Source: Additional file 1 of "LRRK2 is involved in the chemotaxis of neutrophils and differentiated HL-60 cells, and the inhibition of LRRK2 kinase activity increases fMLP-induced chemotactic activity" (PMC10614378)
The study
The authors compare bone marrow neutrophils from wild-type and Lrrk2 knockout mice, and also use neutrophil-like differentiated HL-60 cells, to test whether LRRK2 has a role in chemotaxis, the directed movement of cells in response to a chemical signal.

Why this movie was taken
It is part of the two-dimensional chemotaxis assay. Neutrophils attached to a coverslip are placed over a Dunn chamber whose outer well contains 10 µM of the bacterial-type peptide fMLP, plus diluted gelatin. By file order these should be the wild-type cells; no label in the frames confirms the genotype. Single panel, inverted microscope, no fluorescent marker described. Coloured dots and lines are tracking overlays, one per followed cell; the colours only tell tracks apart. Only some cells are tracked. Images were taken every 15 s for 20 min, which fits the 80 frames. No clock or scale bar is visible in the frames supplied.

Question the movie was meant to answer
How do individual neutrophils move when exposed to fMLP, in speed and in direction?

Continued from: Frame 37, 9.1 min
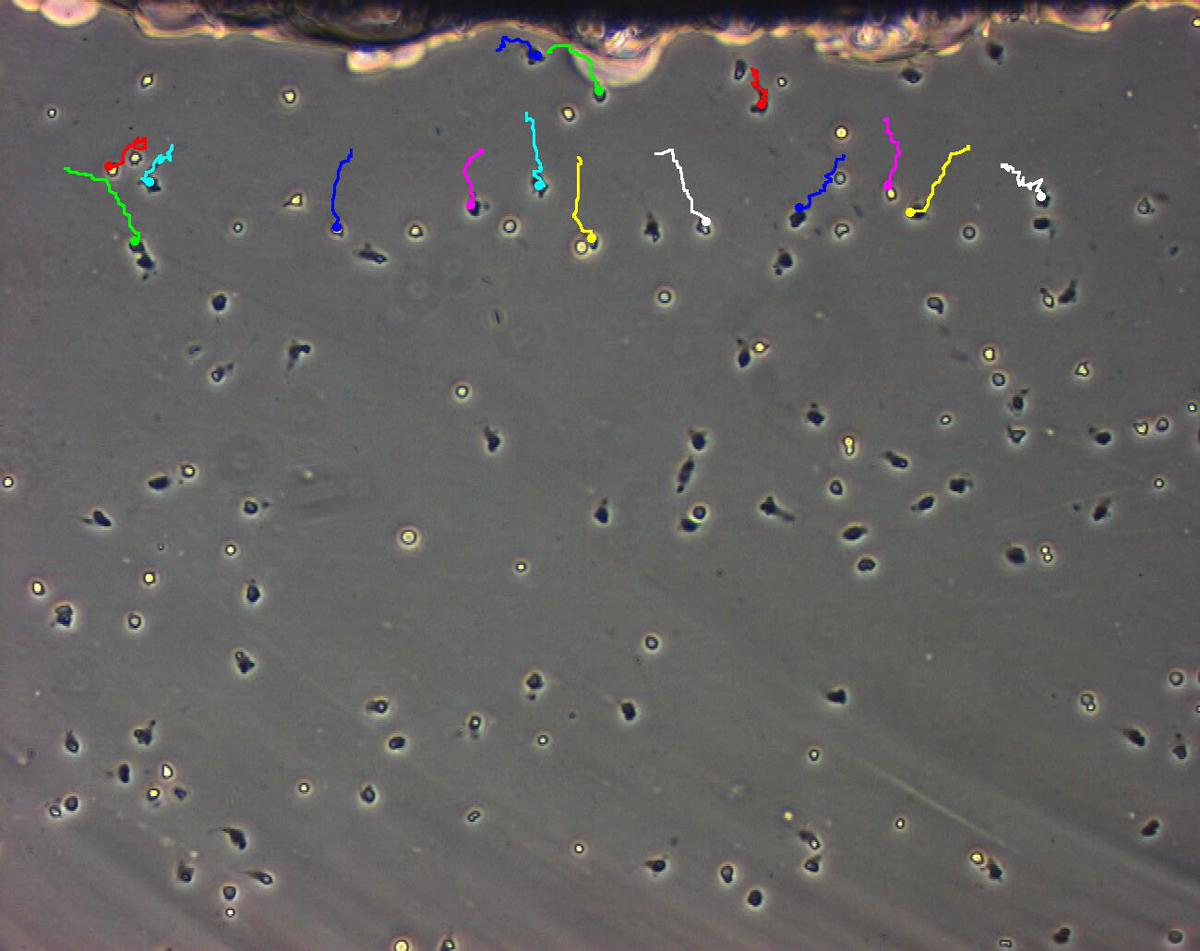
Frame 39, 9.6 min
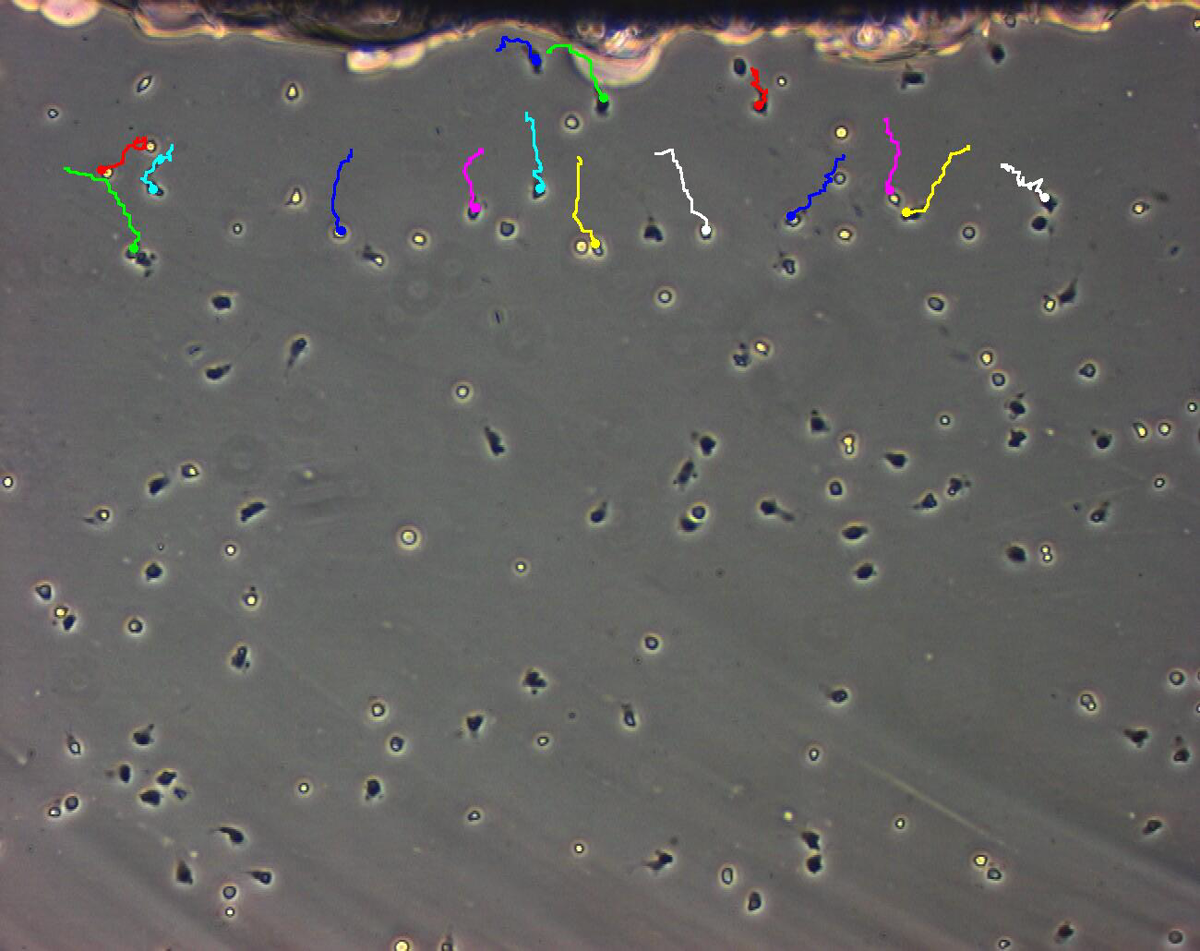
The neutrophils are still creeping outward, while stopping often to rebuild their shape. In 30 s, 13 of the 15 tracked cells end slightly farther from the border, most by less than half a body length. The other two make no outward gain. The bias therefore holds without clear acceleration, and the fMLP source side remains unproven. The cell that sidestepped its round neighbour continues past it.

Untracked cells show how polarity may be reset. A forked cell resolves into one tapered body, probably as one protrusion wins over its rival. An elongated cell gathers into a bright, compact end away from the border, its dark process trailing behind, as myosin contraction against a still-attached rear could produce. Others flatten as neighbours round up.

One bright, round cell in the tracked band moves about a body length toward the border, mostly within 15 s. That is fast for crawling, so it may have lost its grip and been displaced. Nearby round cells stay put, which argues against general flow.

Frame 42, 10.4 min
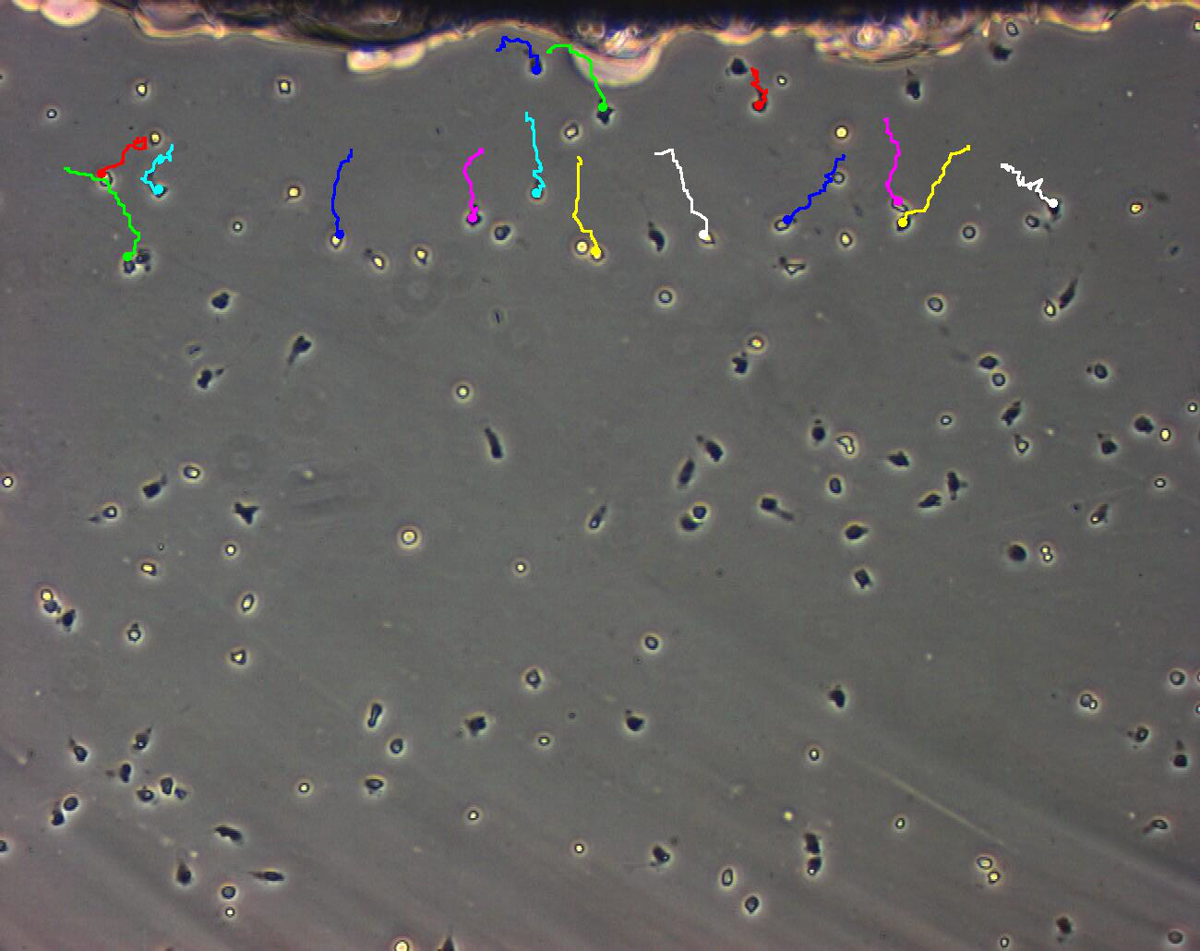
Outward crawling slows to a creep, and the neutrophils again put more into remodelling than travel. Thirteen of the 15 tracked cells still end farther from the border, mostly by less than half a body length in 45 s. Steps this small can partly reflect a changing outline, so they maintain the bias rather than strengthen it. The clearest mover, on the right, advances diagonally by about a body length and comes up against another tracked cell.

Shape changes suggest how polarity is reset. One untracked cell just beyond the tracked band contracts from a dark, lobed form into a compact bright body, puts out processes to either side, then stretches into a triangle. Farther out on the left, an elongated cell compacts, then spreads into three prongs. Contraction may erase an old axis, with competing Rac-driven protrusions then testing new ones. Neither gains much ground, so a new protrusion is not yet a committed front. Elsewhere, cells round up while others flatten, keeping both states in play.

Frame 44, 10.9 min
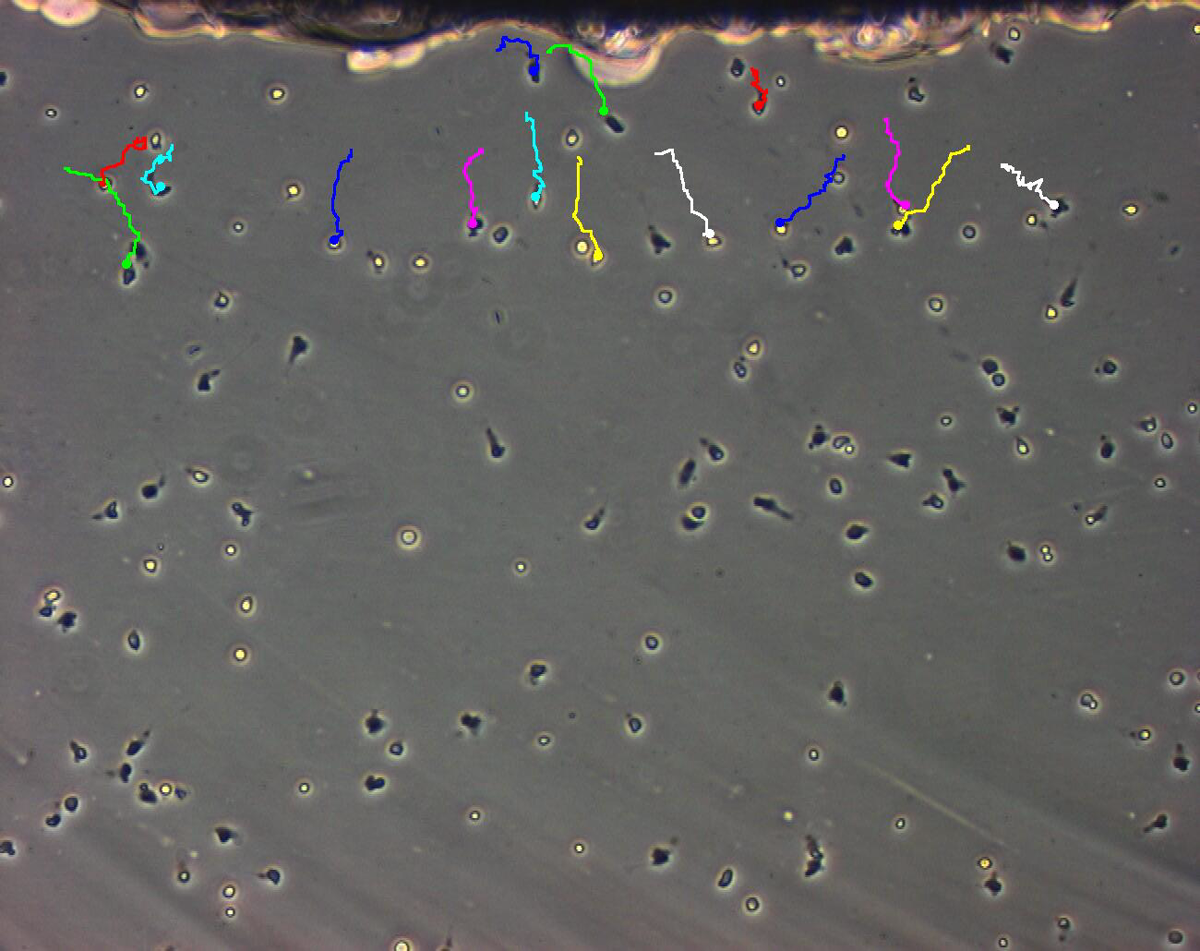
The neutrophils keep creeping outward, and several now have shapes that match the bias. Most tracked cells gain well under half a body length away from the border, and a few make no gain. An edge cell changes from lobed to a smooth oblong within 15 s as its body advances outward. Its marker stays near the rear, so its track understates the step.

Two untracked cells become tapered: a spindle just beyond the tracked band and a rod farther out both broaden at the end away from the border, leaving thin processes on the border side. Rac-driven actin is probably widening the front while the rear narrows and stays attached. Neither has travelled far, so front and rear remain provisional.

Shape cycling continues: one bright round cell flattens within 15 s and stays flat, while a lobed cell compacts just as fast and stays compact. Opposite changes within the same interval again point to cell-by-cell control of adhesion and contraction, with no shared pulse evident.

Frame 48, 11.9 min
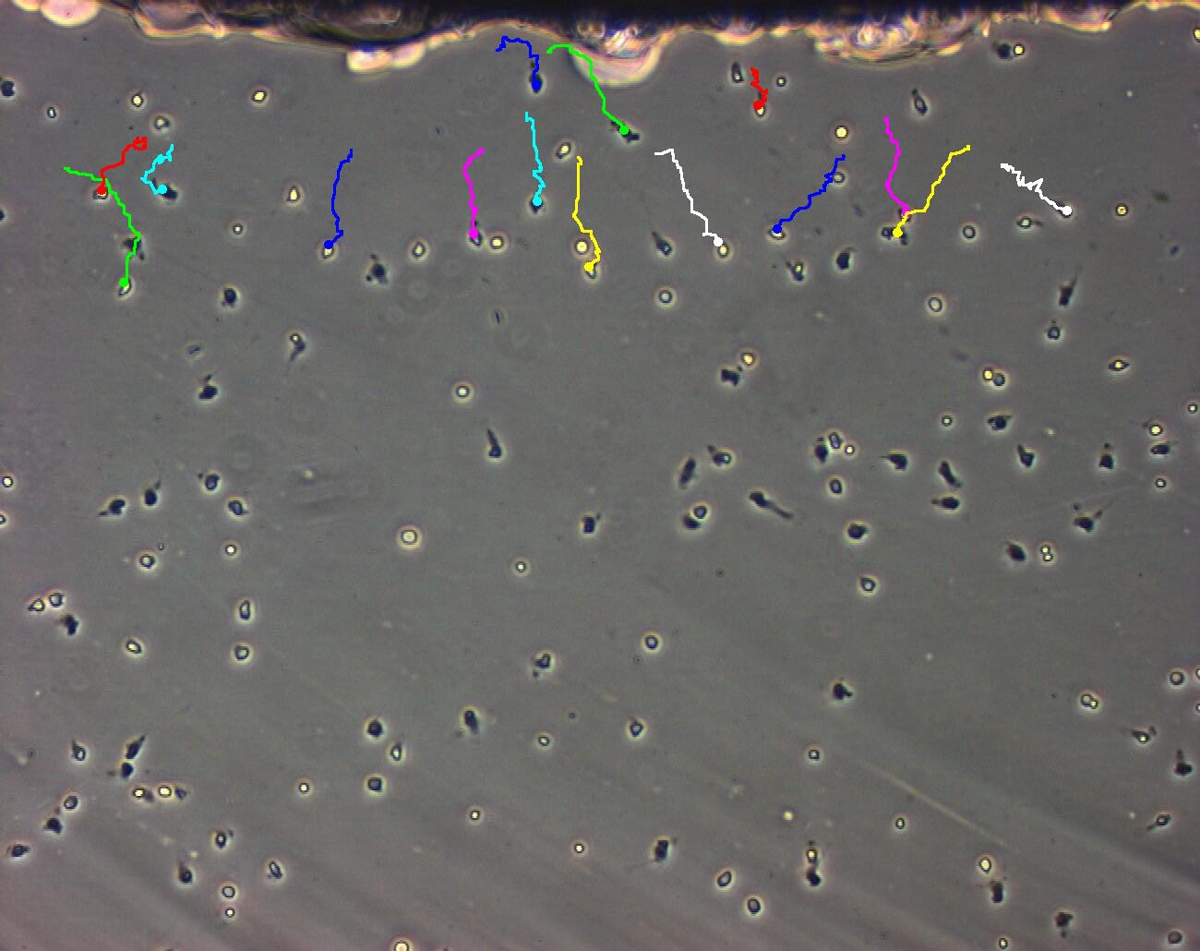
The neutrophils hold their outward bias at a slow, uneven pace. Nearly all tracked cells end slightly farther from the border, most by half a body length or less, but the smooth oblong edge cell and one leftmost cell gain about a full length. Round bodies still keep their places, so these gains are crawling.

A tapered outline is proving a poor guide to travel: the spindle and rod that looked outward-polarised scarcely advance in a minute. Their rears may be too firmly attached for myosin to free. Another untracked cell, with its tail pointing away from the border, contracts into a smaller bright body while keeping the tail, again with little travel.

Spreading differs in durability. Two bright cells just beyond the tracked band darken and flatten within 15 to 30 s and stay spread, whereas one farther out spreads, then becomes compact again within the minute. New adhesions probably stabilise in the first two but fail to hold in the third.

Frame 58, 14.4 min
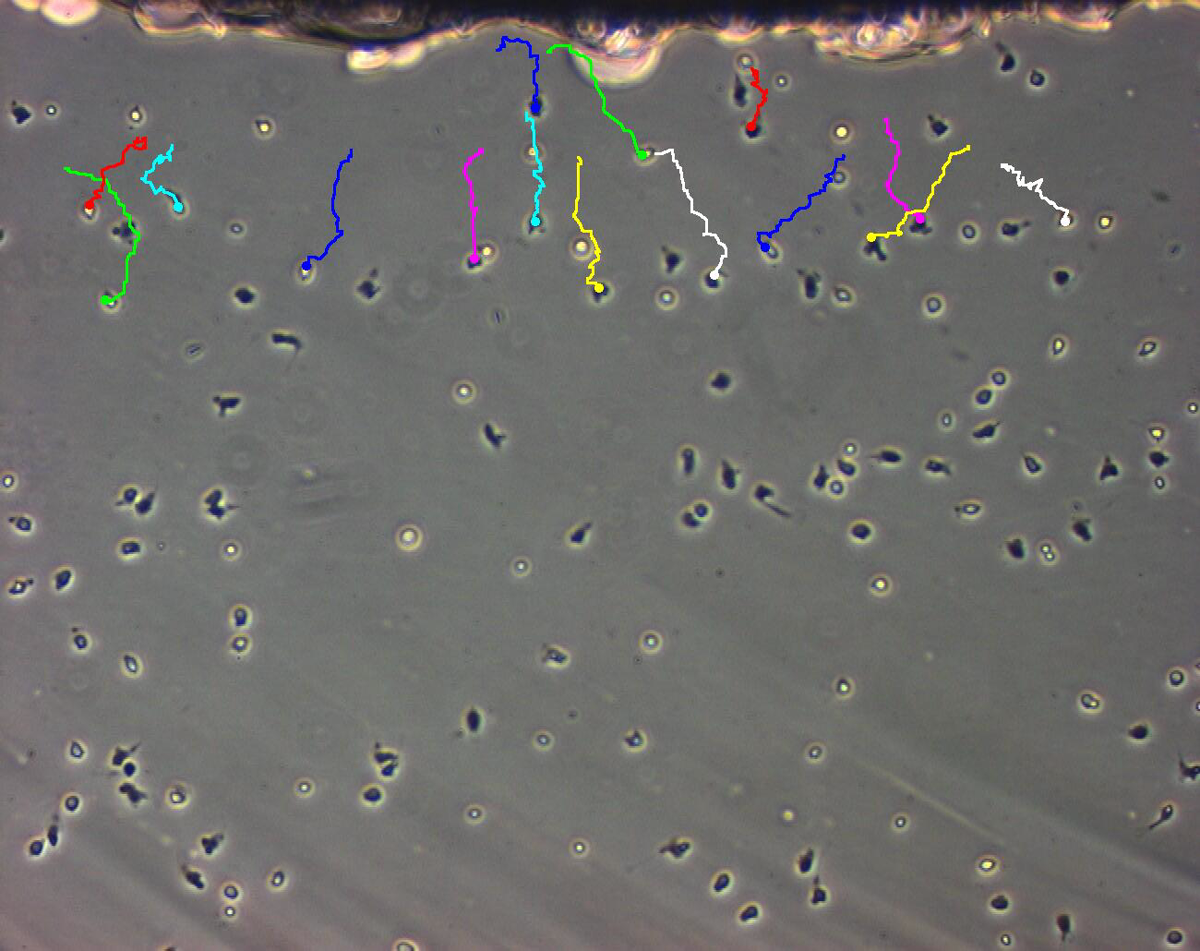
The neutrophils keep crawling outward persistently rather than fast: all 15 tracked cells end farther from the border, most by about one body length in 2.5 min. Fixed round cells again argue against drift, but the fMLP source side is still unproven. The two tracked cells that met on the right now separate sideways and gain little ground, so contact probably redirects protrusion without stopping movement.

At least three tracked cells, including one at the edge, change from compact and bright to dark and spread, then stay spread. They gain about half to one body length outward, no more than two left-hand tracked cells that remain mostly compact, and the largest gain, over one and a half lengths, belongs to a cell that keeps switching between the two states. Firm spreading is therefore not needed for progress here. The untracked cell with its tail pointing outward still barely moves, so an elongated shape alone does not mean progress either.

Farther out, a bright round cell leaves its dark partner, jumps over a body length toward the border within 15 s, and is gone 30 s later. It probably lost adhesion and floated off, which supports that explanation for the earlier sudden displacement.

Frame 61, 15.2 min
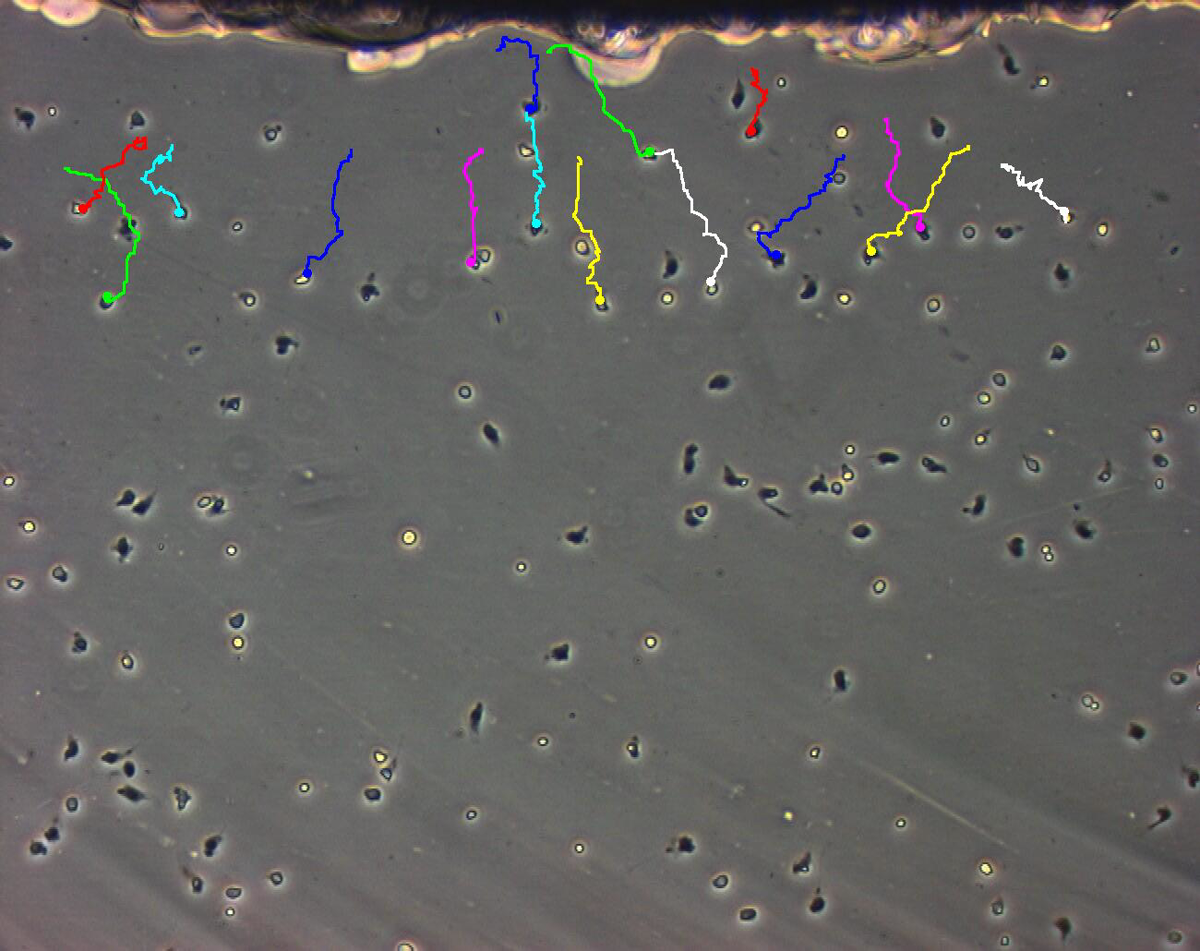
The tracked neutrophils mostly pause and remodel. Only two gain more than half a body length away from the border in 45 s; most others creep outward, while a few make no outward gain. The bias is not visibly strengthening. On the right, one tracked cell goes from compact to dark and spread while turning sideways, probably as renewed Rac-driven protrusion forms a front off its old axis. Another, farther left, rounds up.

Untracked cells show the same mix: a bright cell near the middle flattens and stays elongated, while one near the left border spreads, then compacts again within 15 s.

A bright round cell at the edge moves outward by roughly nine body lengths, slowing with each frame. That is far too fast for crawling, so it was probably loose and carried by fluid. Since stationary round cells may be stuck, they argue against stage drift but cannot exclude weak local flow, as I implied earlier; outward displacement alone is not chemotaxis.

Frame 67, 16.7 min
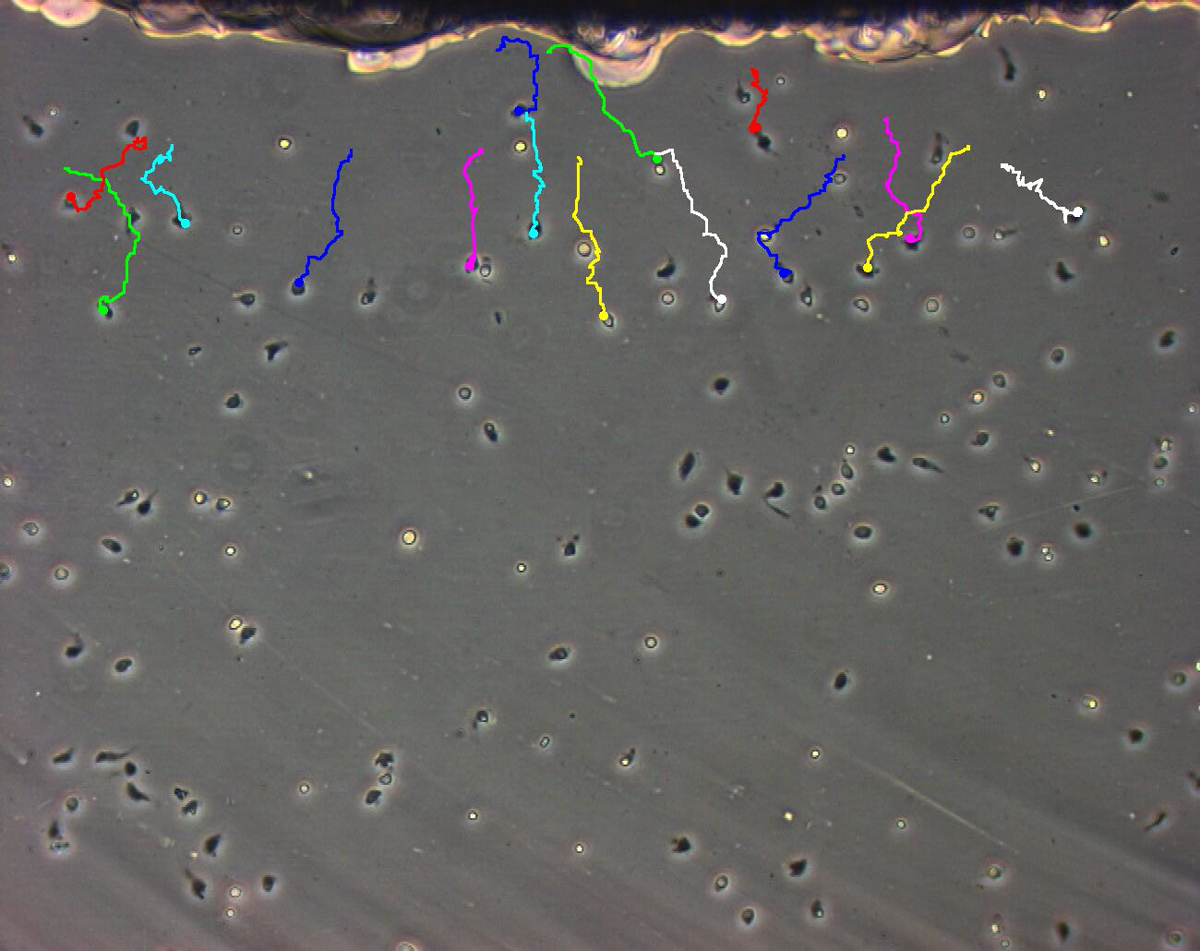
The neutrophils resume outward crawling after the mostly stationary remodelling of the last interval. Eleven of the 15 tracked markers move clearly or slightly farther from the border in 1.5 min, the fastest four by about one body length. The two right-hand cells that met and separated now both progress, so contact did not erase their bias. One edge cell's marker does not advance, but its dark body does, so its track misses a real step. By contrast, two cells mainly slip sideways and a leftmost one turns back toward the border, so steering remains imperfect.

Many spread cells farther out scarcely shift, so spreading alone does not ensure travel. One there rounds up by 15.7 min and is flattened again by 16.2 min almost in place, probably as contraction and adhesion loss give way to Rac-driven spreading. Spatial differences in the cue or in adhesion could explain the contrast with the tracked band, but the fMLP source remains unproven.

